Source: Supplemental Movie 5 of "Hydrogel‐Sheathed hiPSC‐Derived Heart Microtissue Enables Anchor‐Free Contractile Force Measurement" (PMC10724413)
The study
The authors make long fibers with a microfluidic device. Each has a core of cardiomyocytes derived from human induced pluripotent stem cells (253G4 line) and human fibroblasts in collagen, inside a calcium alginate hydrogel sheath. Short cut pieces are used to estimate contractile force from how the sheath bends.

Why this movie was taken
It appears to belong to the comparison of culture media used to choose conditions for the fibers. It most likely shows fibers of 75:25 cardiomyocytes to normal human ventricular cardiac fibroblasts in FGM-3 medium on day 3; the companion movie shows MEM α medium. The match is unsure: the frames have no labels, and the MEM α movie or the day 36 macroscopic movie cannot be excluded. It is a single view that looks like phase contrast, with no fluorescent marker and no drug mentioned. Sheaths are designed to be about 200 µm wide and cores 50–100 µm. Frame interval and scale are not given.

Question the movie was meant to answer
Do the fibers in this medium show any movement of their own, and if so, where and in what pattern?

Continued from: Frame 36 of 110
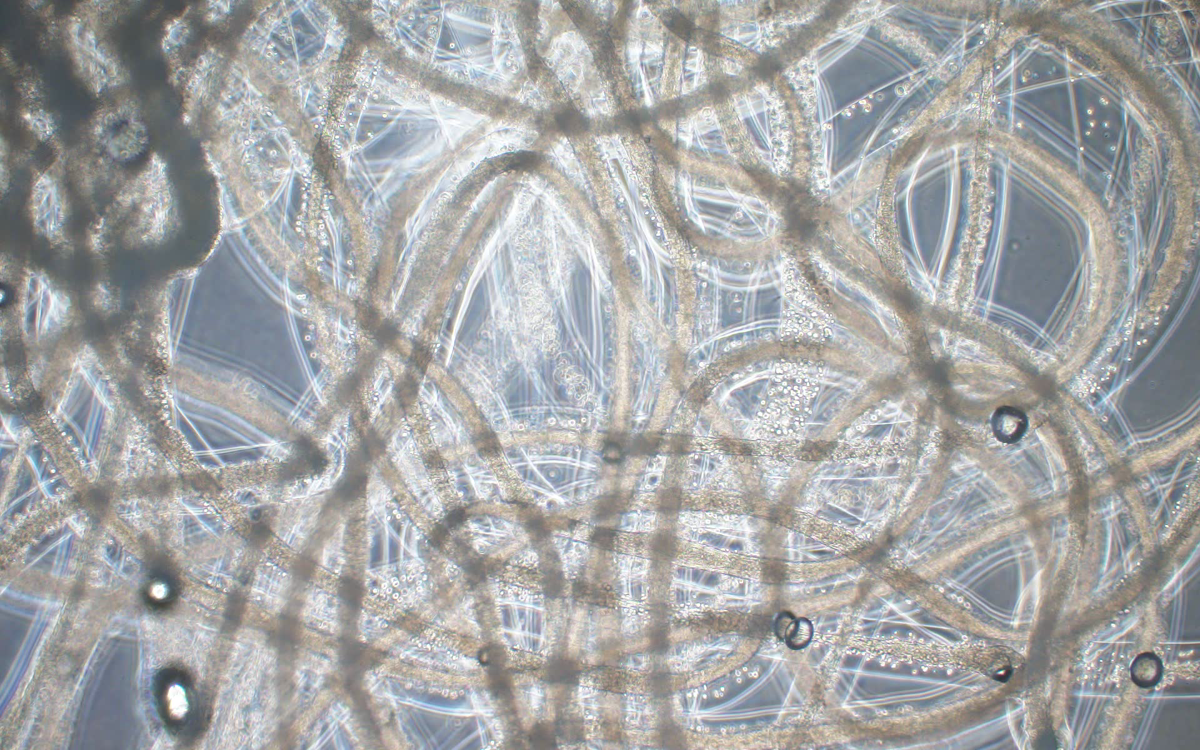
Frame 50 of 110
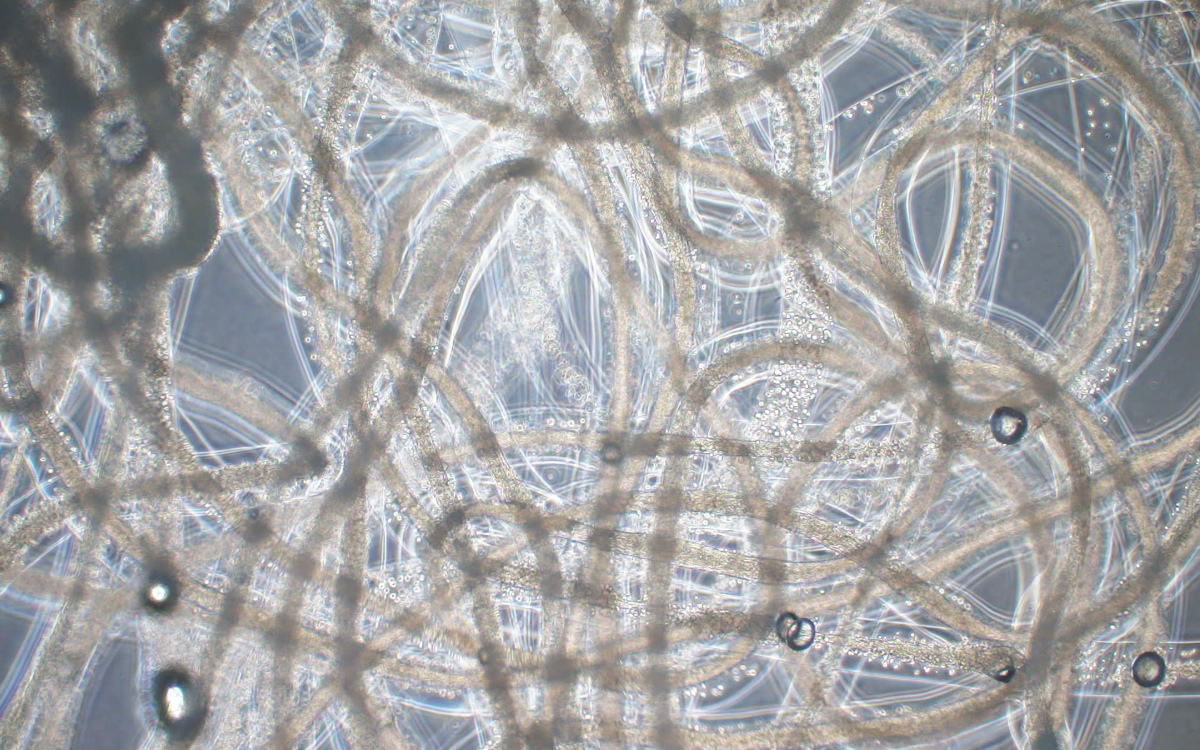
The central loop starts its second pull after a long quiet spell. The loop holds its open shape through nearly the whole interval, then its crown dips toward its open centre over the last two steps and strands in the clump-side limb shift apart; the crossing above stays put. Site, direction and abruptness match the loop's first pull, as expected if its cardiomyocytes again drift to threshold and release calcium. Focus change or a tug remains possible until it recovers.

Early in the interval the crossing above the loop finishes sinking. The cords below the clump reach their inward limit near frame 38 and are back by about 41, the pull and return expected of a twitch. Around frame 41 the strands flanking the loop jerk toward the clump and then ease back, as they did near frame 10. Several sites have therefore now repeated their own movement.

The far lower cords show no new pull. Their bubbles move slightly farther from the clump early on, then stay nearly still, consistent with alginate and collagen finishing their recoil. The loop can therefore dip without a comparable far-group movement, favouring separate triggers over one dish-wide disturbance.

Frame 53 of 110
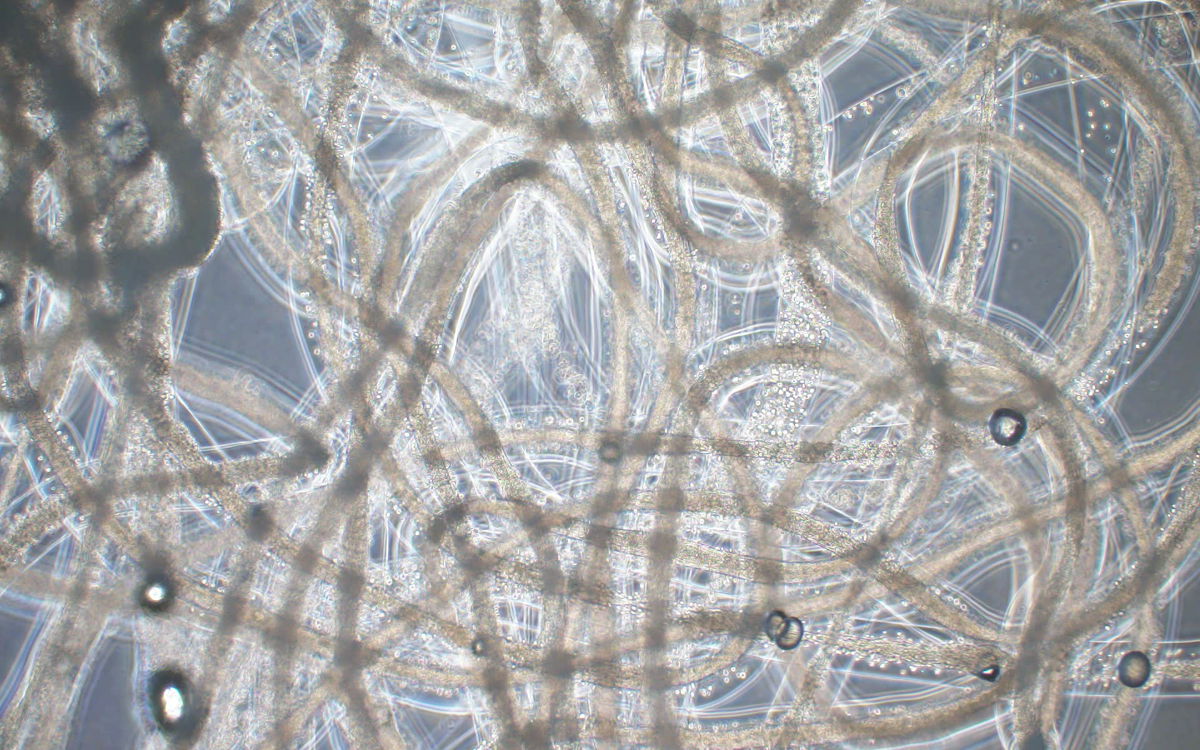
The far lower cords probably begin a third contraction, soon after the loop and near cords pull again. The loop's crown sinks further to its lowest point near frame 52. The near crossing below the dark clump and the small bubble farther along rise mostly in the first two steps, about one frame behind the crown. That order and delay repeat the first loop pull, so coupling or dragging between them remains plausible.

The blunt-ended core and its bubbles barely move at first, then travel quickly toward the clump over the last two steps, and the cords beside the loop's clump-side limb again move with them. This group's pulls appeared by frame 2 and around frames 27 and 52, suggesting a fairly regular interval, while the loop's two pulls were about 31 frames apart. The far cords lagged the loop by about eight frames before but less than three now. A changing lag is better explained by separate pacemaking cardiomyocytes than by one fixed conduction path. Bubbles elsewhere shift slightly, so some fluid or mechanical transmission persists.

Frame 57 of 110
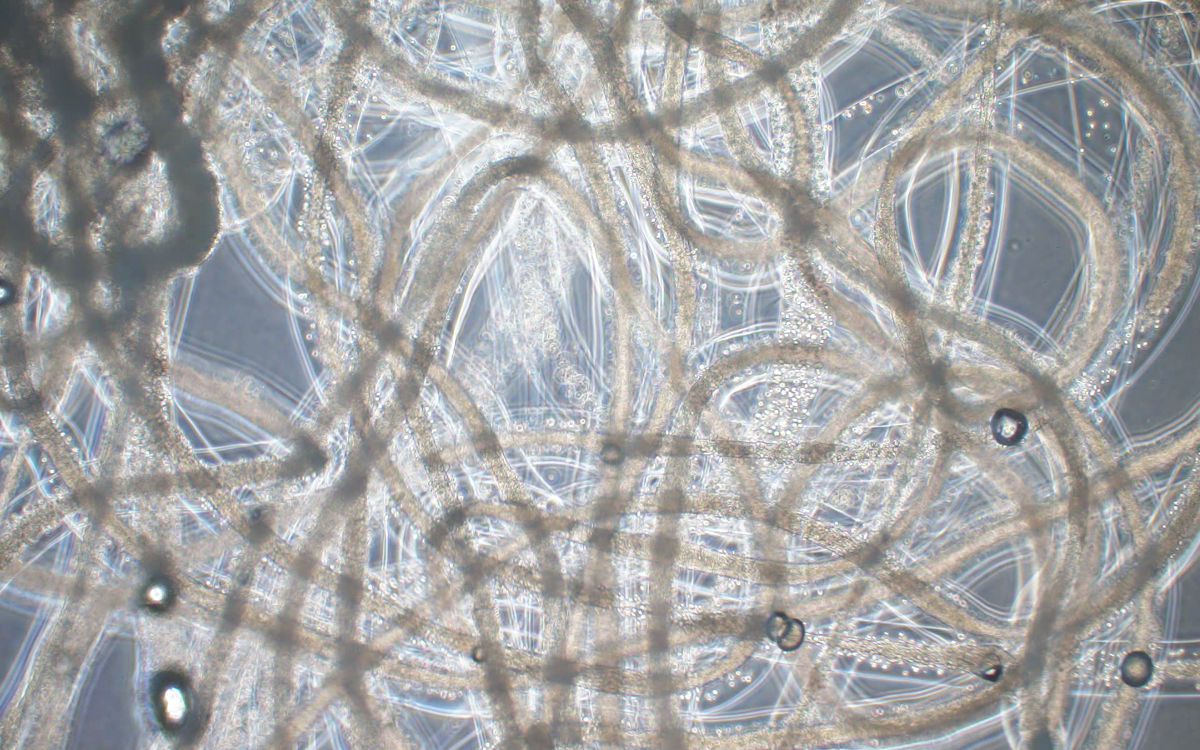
Both regions are relaxing, the central loop slightly ahead of the far lower cords. The loop's crown rises steadily from about frame 54, most in the middle steps, and the small bubble among the lower cords starts down a frame later, the same separation seen in the first release. The blunt-ended core and its bubbles finish moving toward the dark clump early, turn near frame 55, then head back over the last two steps with the cords beside the clump-side limb.

From half-dip to half-recovery the loop's pull has lasted six to seven frames both times, as expected if the same cardiomyocytes repeat a similar calcium rise and clearance and the sheath then recoils. That repeatability is hard to get from drifting medium. Last time the far cords began to pull only when the loop was well into its release; now they release soon after it. Their phase has shifted, favouring separate pacemakers. Still, the loop's recoil could be adding to the far return through touching sheaths.

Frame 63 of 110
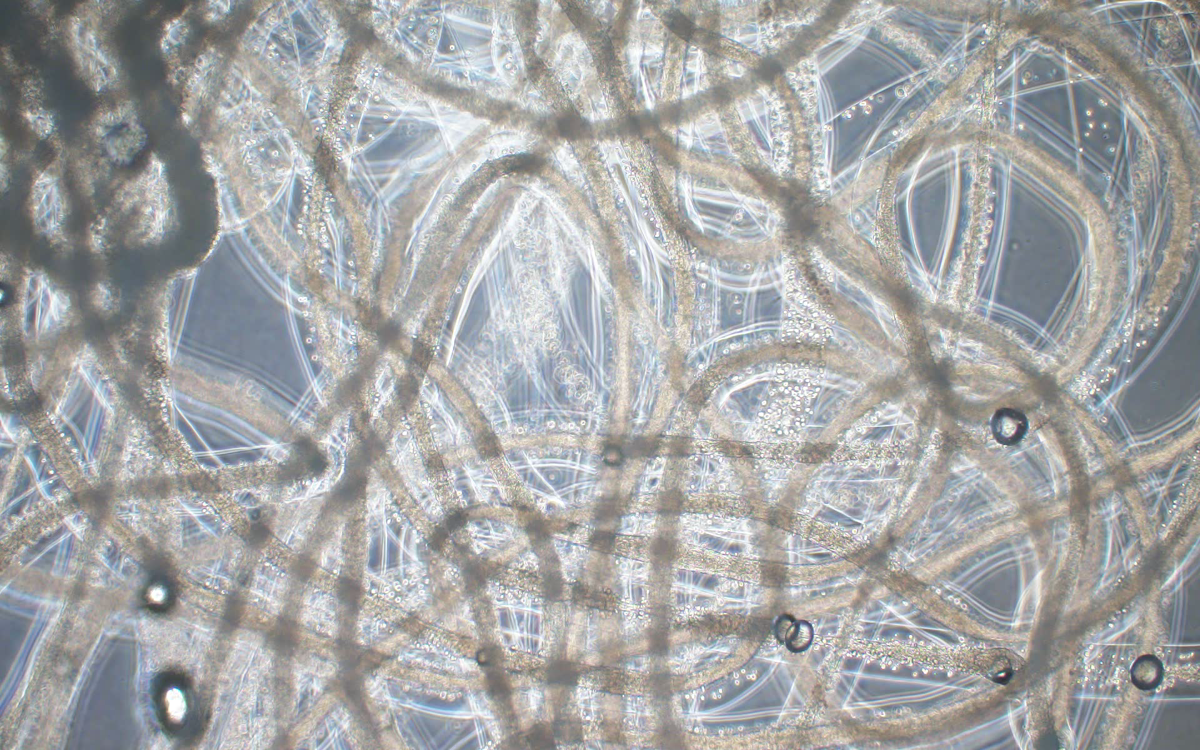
The far lower cords complete their third release and the central loop settles, while the crossing above the loop begins another pull. The blunt-ended core and its bubbles move away from the dark clump most in the first step or two, then creep. That taper resembles the second release: the last cross-bridges are probably detaching as calcium is pumped away, while alginate and collagen recoil against viscous drag. The loop's crown rises only slightly more, so it is unlikely to be the sole driver of the larger far-group return.

In the last step the crossing lifts away from the resting loop, its third such lift after those at the start and near frame 32. The last two come about 13 frames after a loop pull, a steadier relation than the far cords have with the loop. The crossing may therefore be excited along a core that also passes through the loop, though a shared pacemaker elsewhere would do the same.

The far group's releases began around frames 4, 31 and 56. Three similarly spaced cycles strengthen the case for spontaneous, fairly regular beating. The bubble beside the upper crossings hardly moves, so the disturbance remains local.

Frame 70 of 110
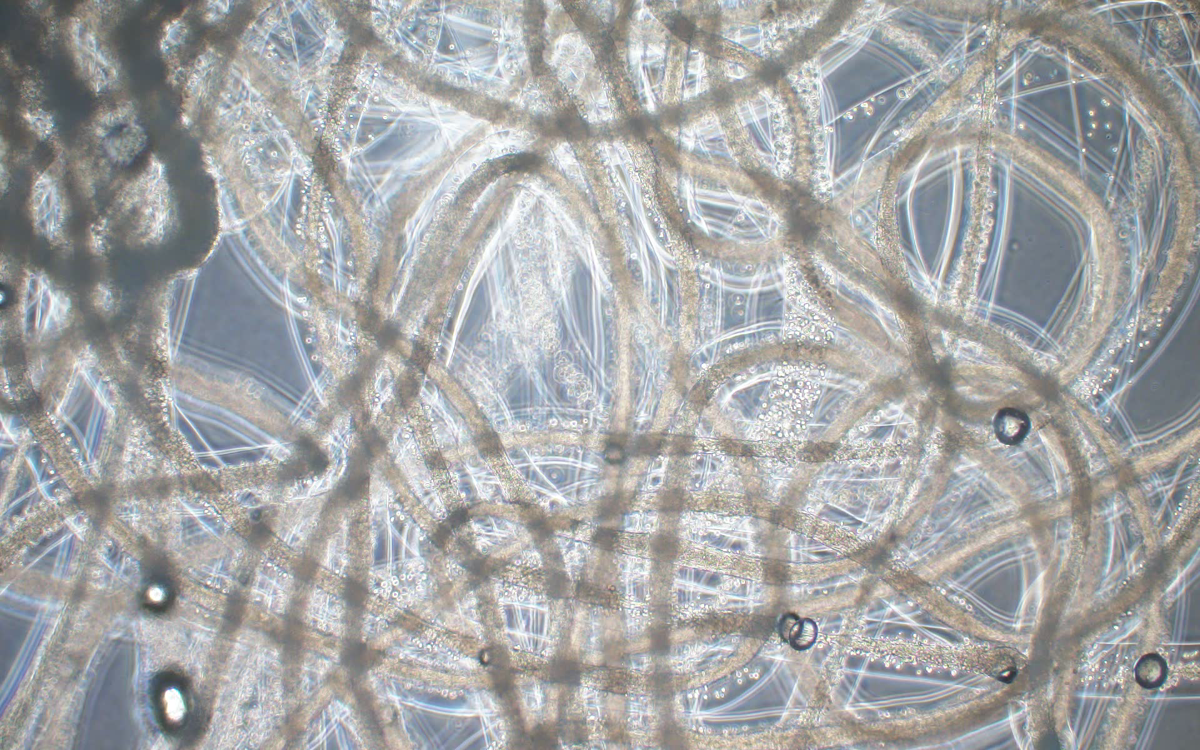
The crossing above the central loop finishes a pull and sinks back, and the cords just below the dark clump follow with a pull of their own, while the loop's crown stays raised. The crossing is highest near frame 66 and almost down by 70. The near cords slide inward mainly between frames 66 and 69, one of them with a sharp jump, and are still displaced at the end. The delay is again about four frames, as in the two earlier cycles. Such a fixed order fits excitation travelling through connected cores better than chance firing, although a mechanical tug repeated each time could look alike.

In the far group, bubbles shift a little farther from the clump, mostly as the near cords slide. They are probably being tugged along rather than just finishing their recoil. No fourth far pull appears, which is consistent with the spacing of about 25 frames: the next would be due near frame 77. A pull then would strengthen the case for a steady local pacemaker.

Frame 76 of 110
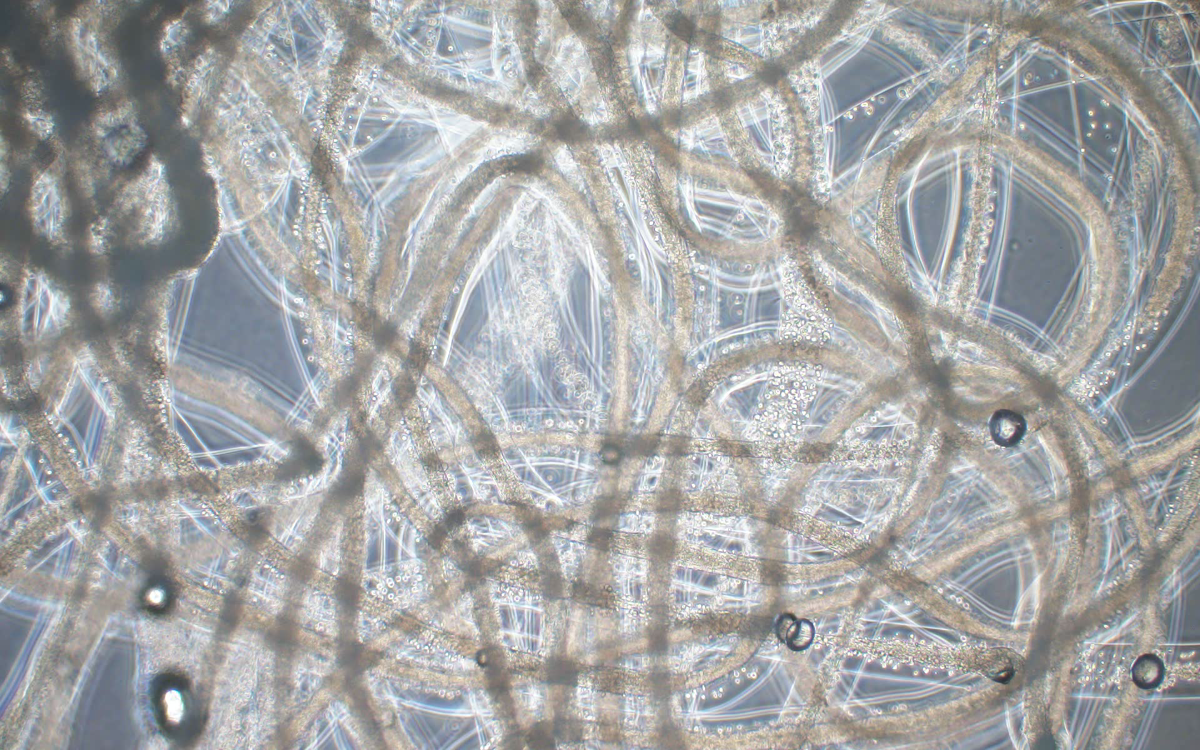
The cords below the dark clump relax and the strands flanking the central loop give a brief twitch-like jerk, while the far lower group still waits. Around frame 71 to 72 the near cords slide back toward the clump, completing a pull, hold and return that supports a separate twitch relaxing as calcium is cleared and the sheath recoils. In the same step the flanking strands jump toward the clump, as they did near frames 10 and 41, and then begin to ease back. Much of the network shifts slightly in this step, but the clump hardly moves, so this is not a stage shift.

The blunt-ended core, its bubbles and the bubble beside the open upper loop drift a little toward the clump from then on. The drift is slow, small and shared beyond the far group, unlike its earlier pulls, so it is more likely passive return or a tug than a fourth contraction. The central loop's crown stays raised with no clear dip. Cardiomyocytes in both regions are probably still drifting toward threshold.

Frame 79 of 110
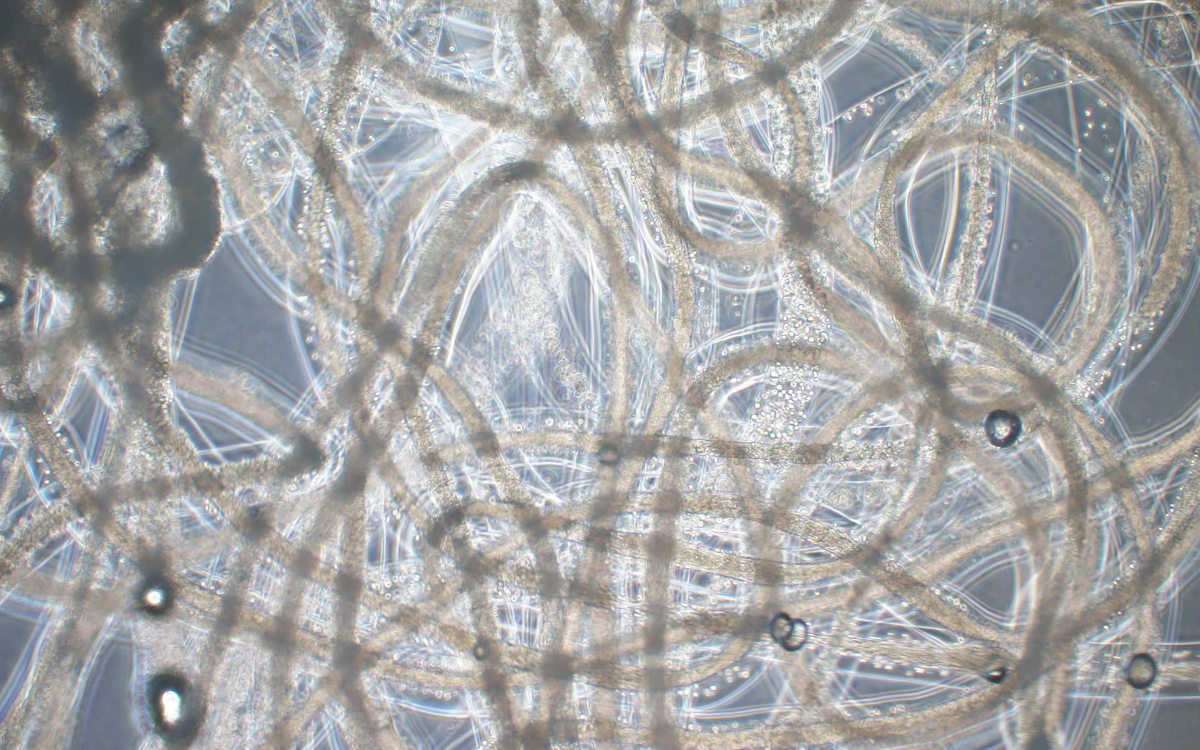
The central loop starts its third pull, and the far lower cords follow closely. The crown dips toward the open centre through all three steps, most in the middle one, as strands in its clump-side limb slide apart. About one frame later the cords below the clump shift and blur and the small bubble among the lower cords rises. In the last step the blunt-ended core and its bubbles start their swing toward the clump, together with the cords beside the loop's clump-side limb. Spread of excitation through continuous or coupled cores, or tugging through touching sheaths, could each produce that order.

The loop has now pulled around frames 19, 50 and 78, as expected of recurring cardiomyocyte firing. The lower cord has followed by about one frame each time, so those two are probably parts of one unit. The far group's spacing is about 25 to 27 frames, and its lag behind the loop has gone from about eight frames to three to two. Separate pacemakers drifting into phase could explain this, but mechanical or electrical interaction now looks more plausible than before.

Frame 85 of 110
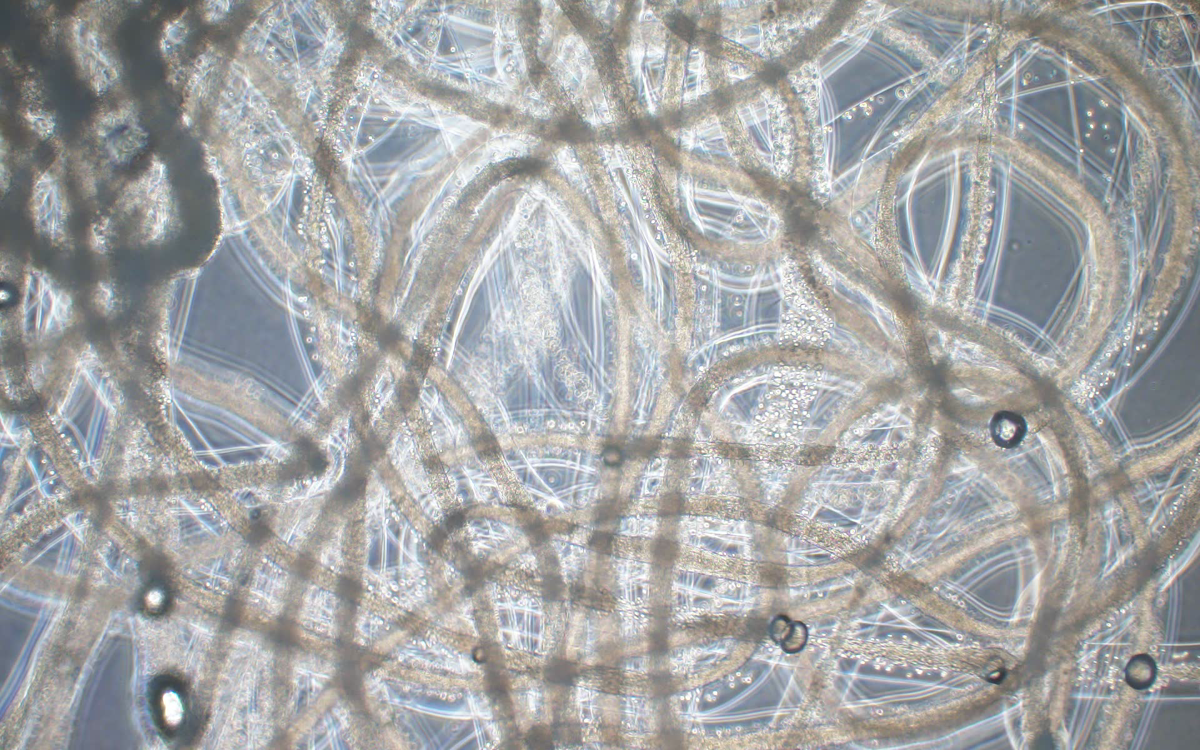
The far lower cords finish their fourth pull and begin to relax almost together with the central loop. The blunt-ended core and nearby bubbles move further toward the dark clump in the first two steps, slow to a turn around frame 82, then return over the last three steps. The slowing probably marks cross-bridge force balanced by bent alginate and stretched collagen. The return fits calcium clearance letting those materials recoil. Far releases now start around frames 4, 31, 56 and 83, a steady spacing that supports spontaneous pacing.

The loop's crown is lowest near frames 80 to 81, then rises steadily, about a frame ahead of the far cords, while the small lower bubble moves the opposite way. From half-dip to half-recovery this third pull again lasts six to seven frames, so the contraction is reproducible. Starts and releases this close fit interacting regions with their own contractile cells, but because the loop lets go first its recoil could help to start the far return. Bubbles moving with the far cords also leave some passive dragging possible.

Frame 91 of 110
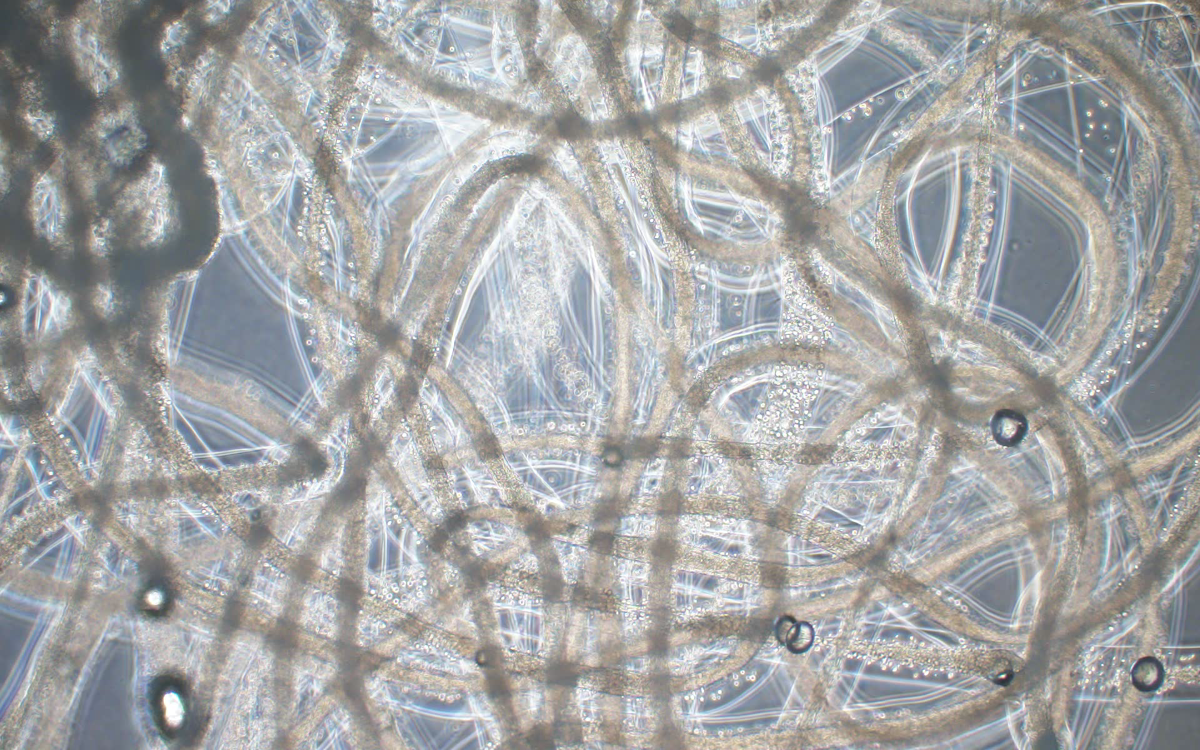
The far lower cords complete their fourth release and the central loop its third, while the crossing above the loop starts a new pull. Beside the far cords, the bubbles move away from the dark clump mainly in the first two steps, then only creep. This is the same taper as after the second and third releases: the last cross-bridges probably detach as calcium is cleared, while alginate and collagen finish recoiling against viscous drag. The loop's crown rises slightly and settles.

In the last two steps the crossing lifts away from the loop, its fourth lift. This one comes about 13 frames after the loop's pull, the same delay as in the two cycles before. The loop and the crossing therefore behave as stages of one repeating sequence, probably because excitation takes a long path through coiled core to get from one to the other. In other work, adding fibroblasts slowed propagation between cardiomyocytes (PMC3123623), which could lengthen such a delay.

Neither the loop nor the far group pulls again here. Past spacing puts the next pull of both near frames 105 to 107. Another close pairing would favour interaction between the regions, although two pacemakers with similar periods could also stay close for a few beats.

